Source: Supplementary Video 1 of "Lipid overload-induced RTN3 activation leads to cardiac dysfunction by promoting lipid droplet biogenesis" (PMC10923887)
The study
The authors ask how lipid droplets come to be stored in heart muscle cells under lipid overload, and whether RTN3, a membrane protein of the endoplasmic reticulum, has a part in it. They use mice on a high-fat diet and cultured primary neonatal rat ventricular cardiomyocytes given the fatty acid palmitate.

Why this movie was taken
It is the control of a set of three live-cell movies; the other two show cells with RTN3 raised or knocked down by adenovirus. Here the cardiomyocytes were infected with an empty adenovirus (Ad NC), and lipid droplets were labelled with the dye Bodipy 493/503, shown in grey (brighter means more dye). The cells were then treated with 500 µM palmitate for 12 h and imaged every 1 h on a confocal laser-scanning microscope; the file has 13 frames. Single panel, no clock printed, no marker for nucleus or cell outline. Scale bar 10 µm.

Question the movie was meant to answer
What, if anything, happens to the number, size, brightness and position of the labelled droplets in a control cardiomyocyte during palmitate treatment?

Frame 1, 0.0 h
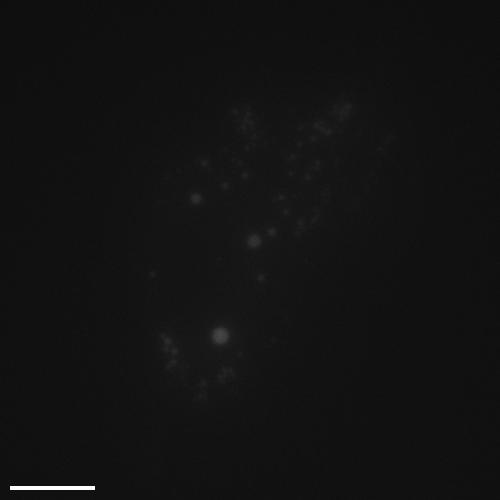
A cardiomyocte handles incoming fatty acid by activating it to acyl-CoA and then either burning it in mitochondria or esterifying it to triacylglycerol. In other cells, that neutral lipid collects between the leaflets of the ER membrane and buds into the cytoplasm as droplets, each a lipid core under a phospholipid monolayer coated with proteins such as perilipins. Droplets grow by local synthesis, lipid transfer from the ER or fusion, and shrink by lipolysis or lipophagy. Palmitate pushes supply beyond oxidation, and storage can buffer its toxicity, although this saturated acid is esterified into triacylglycerol less readily than oleate. Because RTN3 shapes ER tubules, it could plausibly influence this storage; this empty-virus cell sets the baseline.

At the start the cell holds a modest neutral-lipid store. Bodipy partitions into three well-separated round droplets, the largest about 2 µm across, and many dim, mostly submicron puncta clustered in several cytoplasmic territories. The cell therefore already has both small and mature droplets, probably from lipid in its medium or stored earlier. The droplet-poor area between the clusters may contain the nucleus, but nothing marks it. Dim signal could mean little lipid, incomplete dye loading or droplets out of focus.

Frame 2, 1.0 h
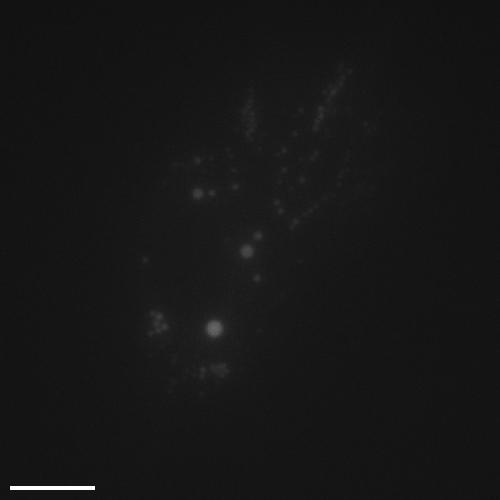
In its first hour in palmitate, the cell mainly rearranges the droplets it already has, while all of them brighten without getting larger. The three large droplets keep their starting diameters to within 0.1 µm, displaced by roughly 1 µm in differing directions, so stage drift alone does not explain the movement. Their Bodipy signal above the surroundings rises by about a third to a half, and that of the small droplets about doubles. The diffuse signal in the cytoplasm rises too, so further dye loading or a better focus fits this unchanged size best. Added neutral lipid in the small droplets, whose size cannot be resolved, remains possible. Once the brightening is allowed for, no more droplets are detectable than at the start.

The small droplets reorganize most. Several now lie in narrow rows, one about 8 µm long, while another group has gathered into a compact cluster. The rows probably follow microtubules or the lanes between myofibrils, where droplets and mitochondria are often packed in cardiomyocytes; contraction or a change of cell shape could also align them. Small droplets sit close to two of the large ones, but no fusion is visible, and hourly sampling cannot show how they got there.

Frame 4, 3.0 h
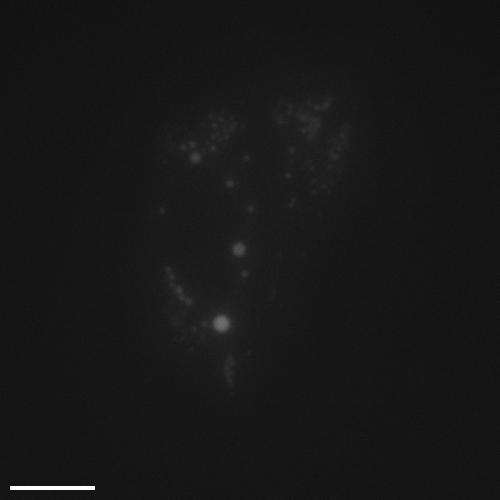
The cardiomyocyte draws its droplets in from its far end and keeps remodelling where its lipid sits, without clearly enlarging the store. The droplet field stays about 40 µm long at 2 h but is only about 33 µm long at 3 h, because the outer lobe that held the long row has emptied. The cell has probably pulled that lobe back or rounded up, although its outline is not labelled. The three large droplets keep their diameters, and their Bodipy signal rises only modestly. The uppermost moves about 4.6 µm in the last hour after staying nearly in place the hour before, while the other two, which had moved the other way, shift back by 2-3 µm. All three head roughly toward the upper end in that hour, so whole-cell movement or drift may account for a shared 1-2 µm, and the rest is local. The droplets near them at 1 h show no sign of fusing: one apparent neighbour is now roughly 5 µm from its large droplet.

Among the small droplets, the long row persists at 2 h but has given way to broad patches by 3 h, while the compact cluster first loosens and is then replaced by a row, probably of the same droplets. That weakens my earlier suggestion of lanes between stable myofibrils; changing microtubules, ER or cell shape fits better. The patches look richer in puncta, but the number detectable in the whole cell does not rise, so gathering explains them better than new droplets forming at the ER.

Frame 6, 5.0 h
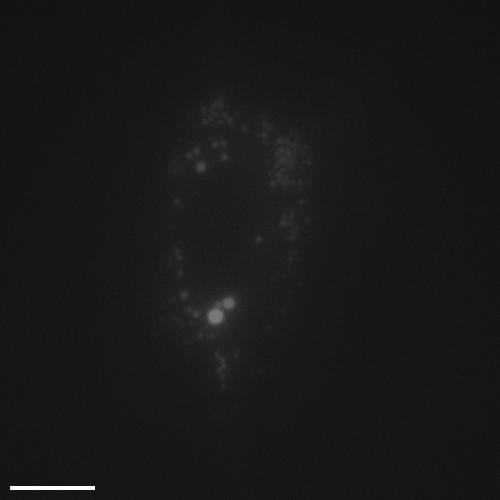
The cardiomyocyte is now bringing existing droplets together and clearing most of them from its centre, still with no clear growth in its store. The middle large droplet travels about 3 µm in each of the last two hours toward the largest, cutting their centre-to-centre distance from about 9 to 2 µm. They now nearly touch, with a small droplet, probably the one between them before, wedged in the gap. Both keep their diameters and remain distinct, so this is close apposition, not fusion. The middle droplet is brighter than at 3 h at the same size, as is the diffuse cytoplasm, which again fits dye loading or focus more than added lipid. Microtubule transport could carry it: in HeLa cells, actively moving droplets average about 0.1 µm per second (PMC3291611), so each hourly step could be one run of under a minute. Slow cytoplasmic flow or a moving nucleus fits equally well.

Small droplets now mostly ring an area about 12-14 by 16 µm. Within it the diffuse dye is weaker over an oval about 7.5 by 13 µm, faint at 4 h and clearer now, as expected for a nucleus that excludes the dye. This strengthens the nuclear interpretation; droplets seen there earlier may have lain above or below it. The outer flank of puncta has shifted inward by about 4 µm, and the short row has spread along the opposite side, so the cell has probably changed shape.

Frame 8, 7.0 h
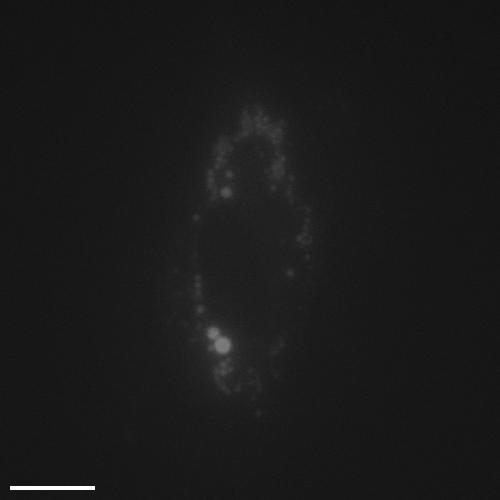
The two large droplets now behave as an attached pair, while the cardiomyocyte's droplet-lined centre shifts and its upper end narrows. The pair moves about 3 µm away from that end by 6 h and less than 1 µm in the next hour. It rotates by roughly 70° in the first hour and only a further 10° in the second. Its centres close to about 1.8 µm apart, so the droplets touch, and both diameters persist, as does a small droplet alongside. Contact without fusion through these two hours suggests tethering through coat proteins or shared ER, though crowding could also hold them together.

The droplet-poor area keeps its size but sits 3-4 µm further toward the pair, as do several droplets at its border. The dye-poor oval inside it shifts by about the same amount. This fits a nucleus moving or being carried with the cytoplasm, and makes pushing more plausible than independent microtubule transport; drift could explain only the shared part. At the narrowing end, patches have become an arch by 7 h around a second, smaller clear space. That space is not dimmer in the diffuse dye, as the oval is, so a second nucleus is not supported; a vacuole or a simple gap remains possible, and blur from the surrounding droplets could hide dimming. Redistribution still dominates; net lipid gain is not evident.

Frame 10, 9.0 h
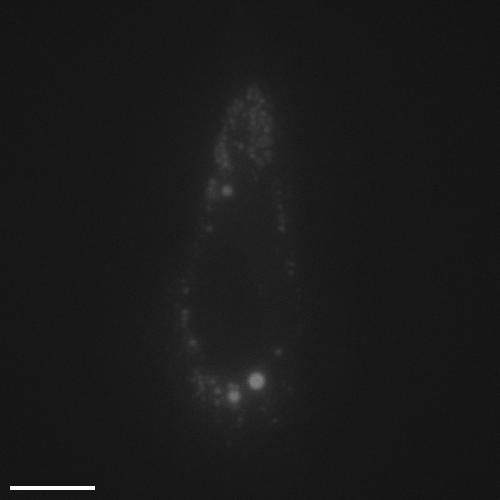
The two large droplets come apart, so their contact was reversible and never progressed to fusion. They still touch at 8 h, but by 9 h, if these are the same droplets, their centres are about 3 µm apart. Both keep roughly their earlier diameters, which argues against large lipid transfer between them. Any tether was weak or temporary; crowding now explains the pairing at least as well.

The separation coincides with the cell lengthening and tapering. In the last hour the smaller droplet of the pair moves almost 7 µm, mainly toward the lower end, while the larger moves about 5 µm, as much across the cell as along it. A small droplet on the opposite border also moves toward the lower end, while the third large droplet stays nearly still, ruling out simple stage drift. The dye-poor oval, probably the nucleus, moves about 4 µm the same way, so both droplets may have been displaced with it; cytoskeletal remodelling probably drives this. The droplet-poor centre lengthens from about 16 to 21 µm, but the oval stays about 7-8 µm wide and no more than about 14 µm long, so the clear area also includes droplet-free cytoplasm. Puncta largely fill the space under the arch, making it look more like a gap among droplets than a vacuole. They look denser, yet the total Bodipy signal at this end does not rise from 7 h, so crowding into the narrowing end explains it better than new droplets.

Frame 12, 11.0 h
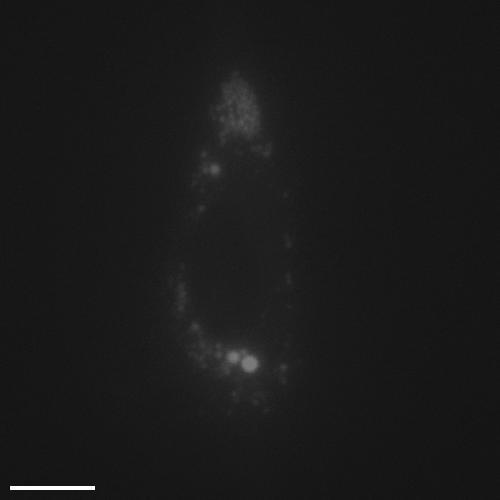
The two large droplets come close again, so apposition in this cell is repeatable as well as reversible and still does not lead to fusion. They drift to about 4.5 µm apart at 10 h, then return to roughly 2 µm by 11 h. That leaves a gap of about 0.4 µm between their edges, too close to the resolution limit to tell contact from near-contact. Both stay near their earlier diameters, with small droplets packed around them. All three large droplets and the upper puncta shift about 3-5 µm the same way in that last hour, so the whole cell or the stage probably moved. The pair's approach is a separate, relative motion, and confinement beside the droplet-poor centre explains it as well as tethering or microtubule transport.

At the tapered end, the small droplets gather from two strands into one dense patch about 8 µm long, filling the gap between them and further weakening the vacuole idea. The patch is brighter because its droplets are packed into less area: the total Bodipy signal at this end is nearly the same at 9, 10 and 11 h. Packing, overlap and perhaps focus therefore explain it without newly made droplets. Droplets along one border also grow fainter, so no cell-wide lipid gain is evident.

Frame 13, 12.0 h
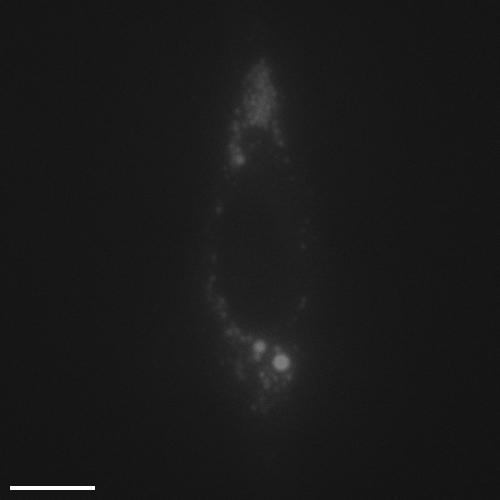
The cardiomyocyte's two large droplets part again, from about 2 to 3 µm between centres, so after repeated close approach they end the 12 h unfused and near their starting diameters. All three large droplets and the tapered patch share a shift of about 3 µm, fitting whole-cell movement or stage drift; only about 1 µm of the separation is local.

Beneath the patch, a clear space about 4 µm wide reopens between two strands of puncta. This restores a vacuole or organelle as a possibility I had discounted, though a passing gap in the droplets is as likely. Small droplets also gather around the pair, leaving most visible lipid at the two ends of the droplet-poor centre.

Over the series, then, this control cell mainly redistributes its store. The large droplets do not grow measurably, all staying within about 0.2 µm of their first diameters. Droplet signal is roughly twice its starting level, but most of that rise came in the first hours, along with a brighter cytoplasm, and the number of detectable droplets did not increase. One optical plane still cannot exclude new small droplets, and RTN3's effect needs the other two movies.

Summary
Cardiomyocytes activate incoming palmitate for oxidation or for esterification into neutral lipid. In other cells, neutral-lipid droplets form at the ER, then grow, move, fuse or are broken down. This cell already held three large droplets and many small ones at 0 h, and over 12 h it mainly redistributed them. In the first hour all droplets brightened without enlarging. From 1 to 3 h the small droplets shifted between rows, clusters and patches as the far lobe of the cell emptied. By 5 h the droplets lined a clear centre holding a dye-poor oval, probably the nucleus, and two large droplets had come together. They stayed paired through 8 h, separated by 9 h, came close again at 11 h and parted by 12 h, without fusing. Measured along its own axis, the droplet field shortened from about 40 µm at 1-2 h to 31 µm at 4-5 h, then lengthened to 37-40 µm from 9 h, while narrowing from about 18 to 11 µm and turning by almost 30°. The cell probably retracted first and then elongated. Small droplets packed into the tapered end and around the lower pair. Cytoskeletal remodelling and crowding around a moving nucleus probably drove this, but neither structure was labelled.

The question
The movie answers partly. Position changes clearly: scattered droplets at 0 h line a clear centre by 7 h and concentrate at its two ends by 12 h. Size does not change measurably: the three large droplets start at about 1.8, 1.5 and 1.1 µm and end at about 1.9, 1.3 and 1.2 µm. Brightness roughly doubles, mostly in the first 1-5 h, at constant size and alongside the diffuse cytoplasm, so dye loading or focus is the likelier cause. The largest droplet saturates from about 5 h, so its later brightness cannot be read. Number does not clearly rise: once brightness is allowed for, about 65-85 droplets are detectable throughout, though crowding and focus limit the count. The dense patch at the tapered end gains brightness but almost no total signal. Net lipid storage remains unresolved, since one plane misses droplets above and below. The same kind of view does show growth when it is large: in the single cell with raised RTN3, several droplets reach roughly 4 µm and a touching pair appears to merge between 1 and 2 h, while the single knockdown cell keeps few small droplets. One cell per condition and no palmitate-free comparison cannot establish either RTN3's effect or that palmitate caused the rearrangement.

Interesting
1. Large droplets come together repeatedly without fusing (touching at 6-8 h, nearly so at 5 and 11 h). Their coats may resist coalescence, or crowding may bring them together only briefly. In adipocytes, FSP27 promotes clustering and then, through a separate region, fusion (PMC3237475), so the two steps can be uncoupled. Non-fusion is well supported; the mechanism is not. Imaging every few seconds in three dimensions, with perilipin labelled and then depleted, would test this.

2. The droplet field contracts, turns and then elongates, and small droplets gather at the tapered end (7-12 h) while the dye-poor oval moves toward the other. This could reflect elongation, early palmitate stress or microtubule-guided sorting. The rearrangement is clear, its cause uncertain. Membrane, nuclear and microtubule markers, with vehicle controls and nocodazole, would separate these possibilities; a viability dye would test for injury.

3. Droplets brighten about twofold while the large ones keep their size. Dye may still have been entering, or small droplets may have taken up lipid below the resolution limit while large ones balanced synthesis against lipolysis. Weak storage would not be surprising, because in rat insulin-producing cells palmitate alone induces only minor droplet formation (PMC4766664). My confidence is low because dye uptake and focus were not controlled. Pre-equilibrated dye without palmitate, and a pulse of traceable palmitate followed in three dimensions with and without DGAT or lipase inhibitors, would show where new lipid goes.

